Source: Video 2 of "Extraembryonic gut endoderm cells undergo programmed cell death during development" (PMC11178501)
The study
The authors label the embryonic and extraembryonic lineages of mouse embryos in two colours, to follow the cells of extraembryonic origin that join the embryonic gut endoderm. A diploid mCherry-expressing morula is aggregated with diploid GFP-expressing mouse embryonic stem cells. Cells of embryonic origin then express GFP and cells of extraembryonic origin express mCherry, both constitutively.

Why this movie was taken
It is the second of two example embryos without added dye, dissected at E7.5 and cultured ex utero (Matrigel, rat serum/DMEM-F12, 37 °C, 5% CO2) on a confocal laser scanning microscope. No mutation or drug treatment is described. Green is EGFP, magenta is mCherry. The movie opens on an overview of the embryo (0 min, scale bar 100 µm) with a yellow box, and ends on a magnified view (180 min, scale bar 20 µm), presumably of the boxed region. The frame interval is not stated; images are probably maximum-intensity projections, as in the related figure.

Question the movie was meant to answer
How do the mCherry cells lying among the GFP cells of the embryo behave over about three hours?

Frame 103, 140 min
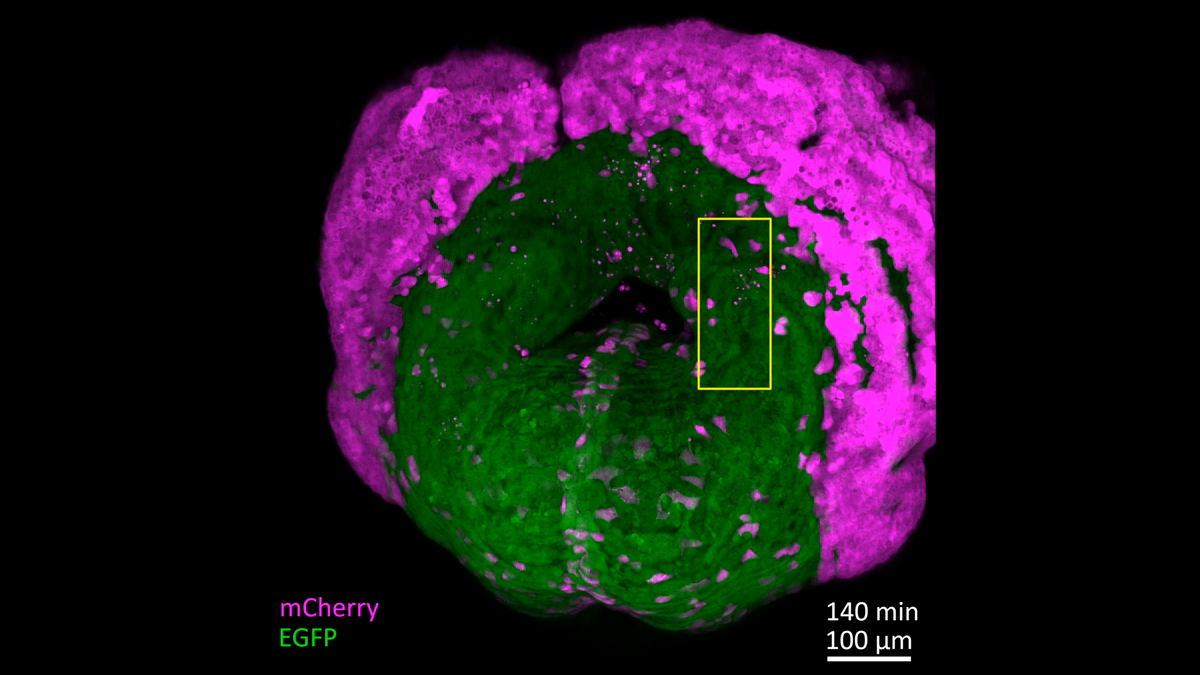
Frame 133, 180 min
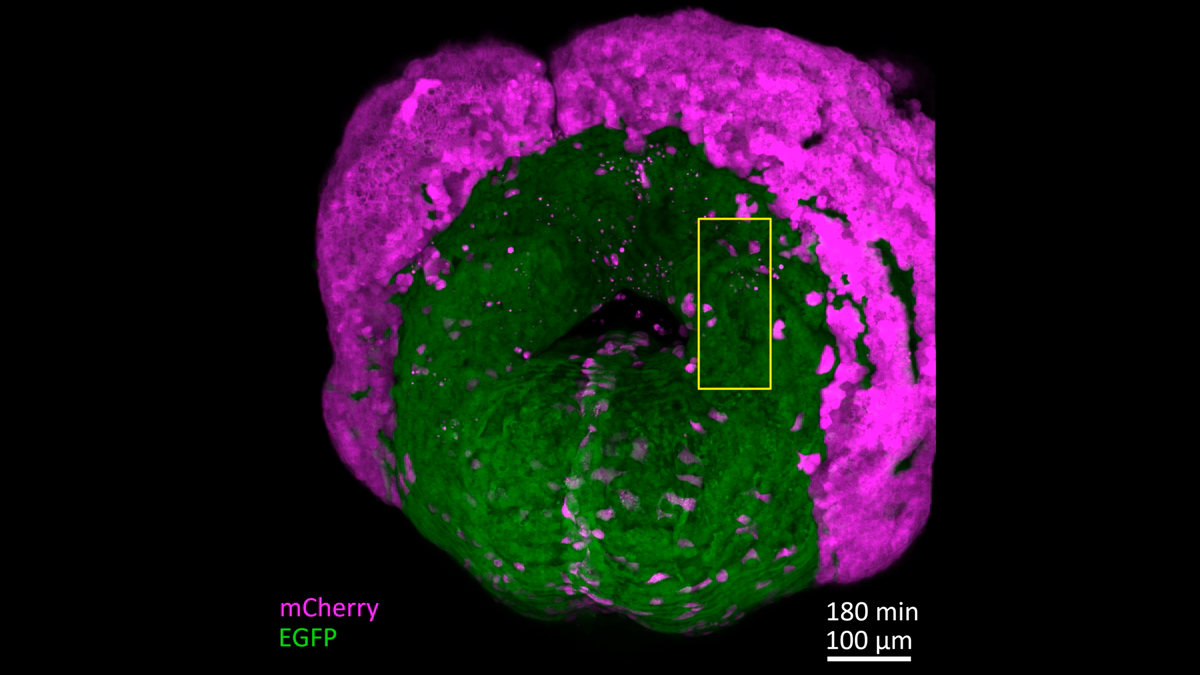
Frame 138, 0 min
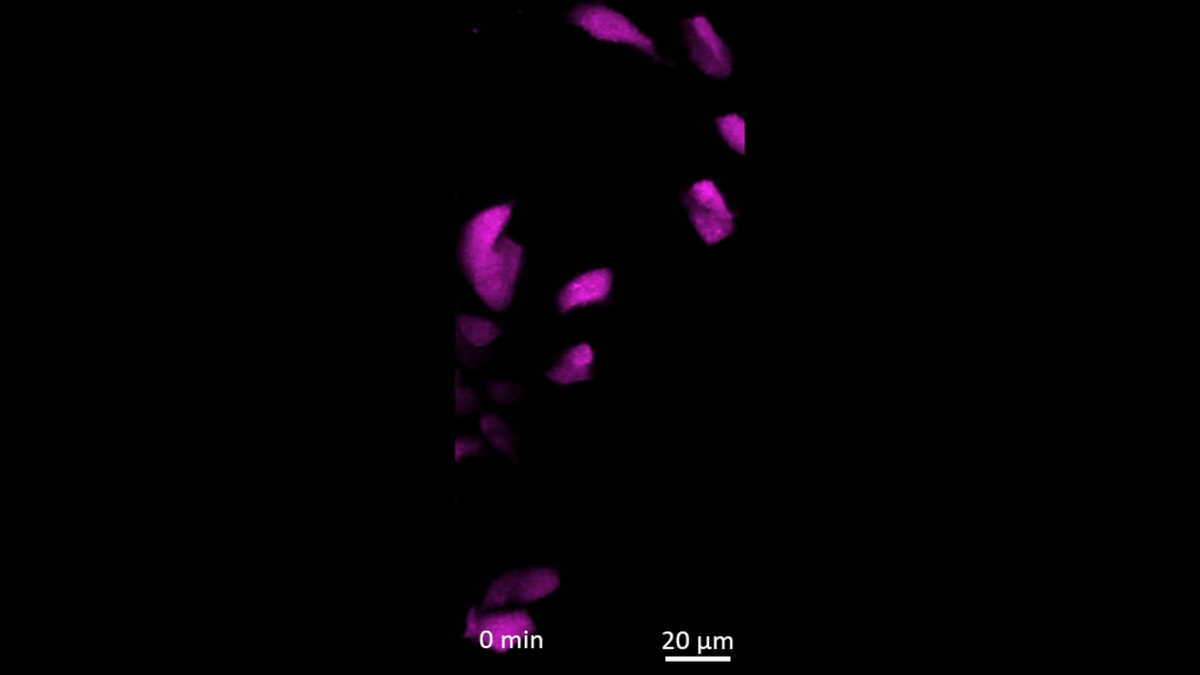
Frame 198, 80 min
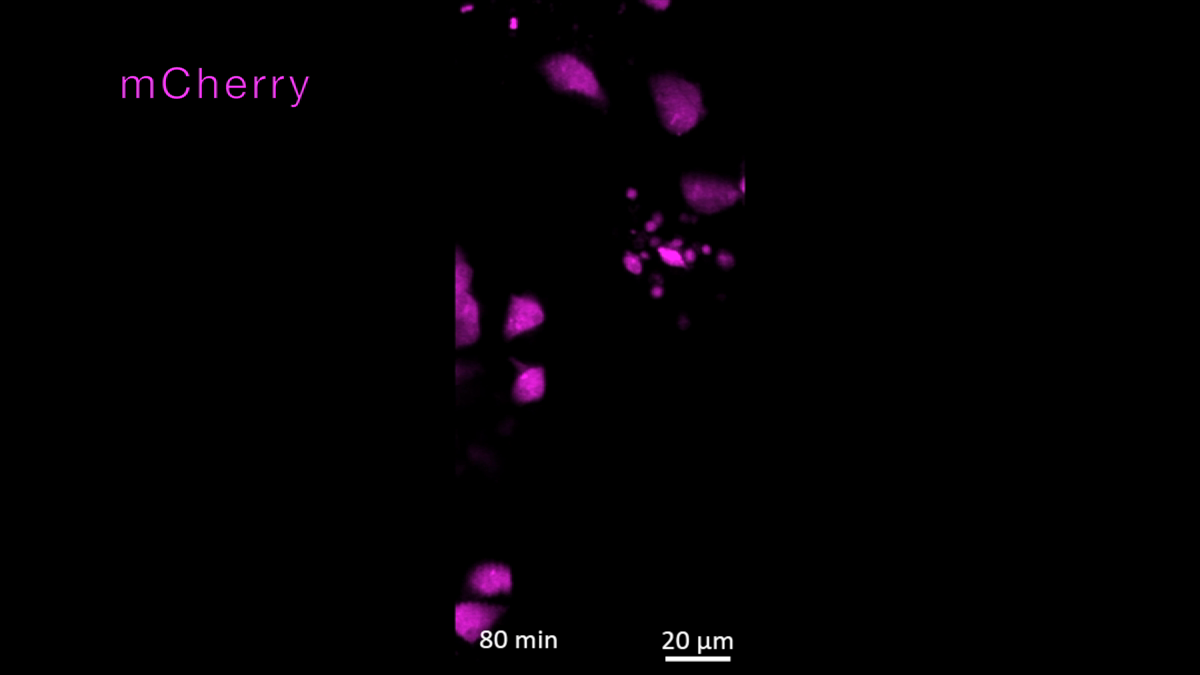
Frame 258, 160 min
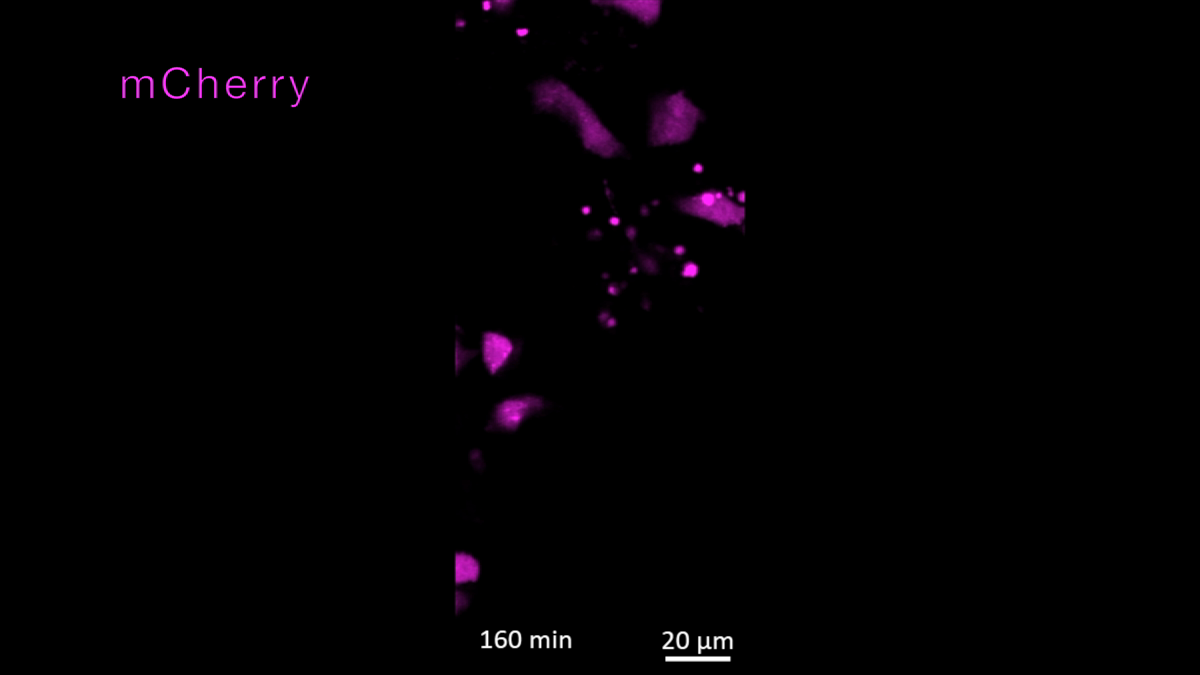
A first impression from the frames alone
An integrated extraembryonic-derived cell goes from whole to condensed core with blebs within one 20 min interval, while most mCherry neighbours persist. Frames: the cell is whole at 0 and 20 min, is a bright compact core ringed by small round bodies at 40 min, and has broken up further by 60-80 min. Other mCherry cells fragment at separate sites (opposite flank by 20 min, ahead of the recess by 60 min). Knowledge: condensation with blebbing is typical of apoptosis. Inference: part of the extraembryonic-derived gut population is being removed cell by cell as the foregut forms. The background asks how these cells behave but does not say that they die. Probably the central result of the movie. Culture or light stress remains possible.

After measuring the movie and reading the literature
Yolk-sac-lineage gut cell dies by breaking up
One red cell of extraembryonic origin in the early mouse gut layer shrinks to a bright core and bursts into small bodies within 20 minutes, while the five red neighbours that stay in view remain whole; this is the programmed cell death that the source paper itself reports.

As the mouse gut forms, cells of extraembryonic origin lie scattered within the embryonic endoderm. Here they carry mCherry among EGFP cells. The first reader saw one fall apart between two time points, and that is correct.

What remains untested comes first. This embryo has no death marker, inhibitor or unimaged control, and a dying green cell would be invisible in the uniform green sheet. Cause and selectivity therefore cannot come from the movie alone.

Of 9 bright mCherry cells in the magnified box, 1 fragments, 5 stay whole to 180 min and 3 leave the view. The cell is one object of about 2160 and 2127 px at 0 and 20 min. At 40 min it has a clipped bright core, absent before, ringed by small bodies. The core then shrinks while pieces multiply and spread. Red signal shows no abrupt loss at breakup once neighbours are masked (276k to 216k, then 269k at 80 min, 112k at 180 min), but whole neighbours vary as much, so this argues only weakly against lysis. Neighbours keep their form, which excludes focus, drift and splicing.

I saw 4 breakups in this embryo, and both other movies show the behaviour. Foci ahead of the recess exist from the first frame, so that part of the reader's timing is off and some death preceded imaging.

Apoptosis of this cell is the best explanation, at about 93%. The independent support is the paper's: cleaved CASPASE3 in mCherry cells, acidified remnants, and mCherry cells persisting at E13.5 without p53. Against a p53 role this early, their mCherry share at E9.5 is about the same with and without p53. The link to foregut formation is weak: foci are mostly headward and cell-sized objects drop more there, but folding biases the count and only 2 of my 4 breakups lie in the headward half. Culture or light stress as trigger is not fully excluded.

The death is not new. It is the paper's title, and the text cites this movie for it; a referee agreed that the movies show it. Engulfment cannot be judged here, because green on the fragments is bleed from the magenta colour table.

One small lead remains: bright bodies over a single intact mCherry neighbour. It is one case in a projection and may be chance overlap.

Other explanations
1. Apoptosis triggered by culture, dissection or light: about 10-15% as trigger of this event. For: every movie is of a cultured, imaged embryo. Against: foci exist at the first time point (this does not exclude dissection), and 5 of 6 followed cells survive the same light. The C-CASP3 embryos were fixed, but I found no explicit statement that they were uncultured.
2. Equal death among EGFP endoderm cells: not testable here, and no per-lineage death rate was found in what I read. This would not undo the observation but would undo selectivity.
3. Necrosis or lysis: about 5%. Discrete bodies and no abrupt signal loss speak against it, but the signal test is weak because whole cells vary as much.
4. Mitosis or shape change: <2%. Many unequal bodies; paired round bodies compatible with division look different.
5. Focus, drift, splice or scaling artefact: <1%. Neighbours stay whole in the same frames.

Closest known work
Nearest, opened: PMC11178501, the source paper. Same process, same movie, same explanation, plus caspase, LysoTracker and p53 evidence. What is left as new: nothing about the death itself, only the untested details under novel_case.
PMC8085119, opened in part: neighbouring blastomeres engulf apoptotic cells in mouse blastocysts; same clearance idea, earlier stage, other lineage.
PMC4490561, opened in part: beads-on-a-string protrusions of apoptotic monocytes in vitro; resembles the thread at 100-160 min, other cell type.
PMC13522565, abstract only: zebrafish epithelial cells clearing apoptotic cells.

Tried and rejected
Green on fragments as uptake by GFP cells: rejected, the magenta colour table puts about 0.16 of red into green. 
First red-sum box: withdrawn because it included part of a neighbour; repeated with masks, and whole cells vary as much, so 'contents conserved' is downgraded to 'no abrupt loss'. 
Headward bias of death: downgraded, only 2 of 4 seen breakups are headward of the line. 
Late fragment counts as one cell: rejected, a second dying cell contributes. 
Brightening before death: not seen, pixels >=200 fall from 174 to 97 between 0 and 20 min.

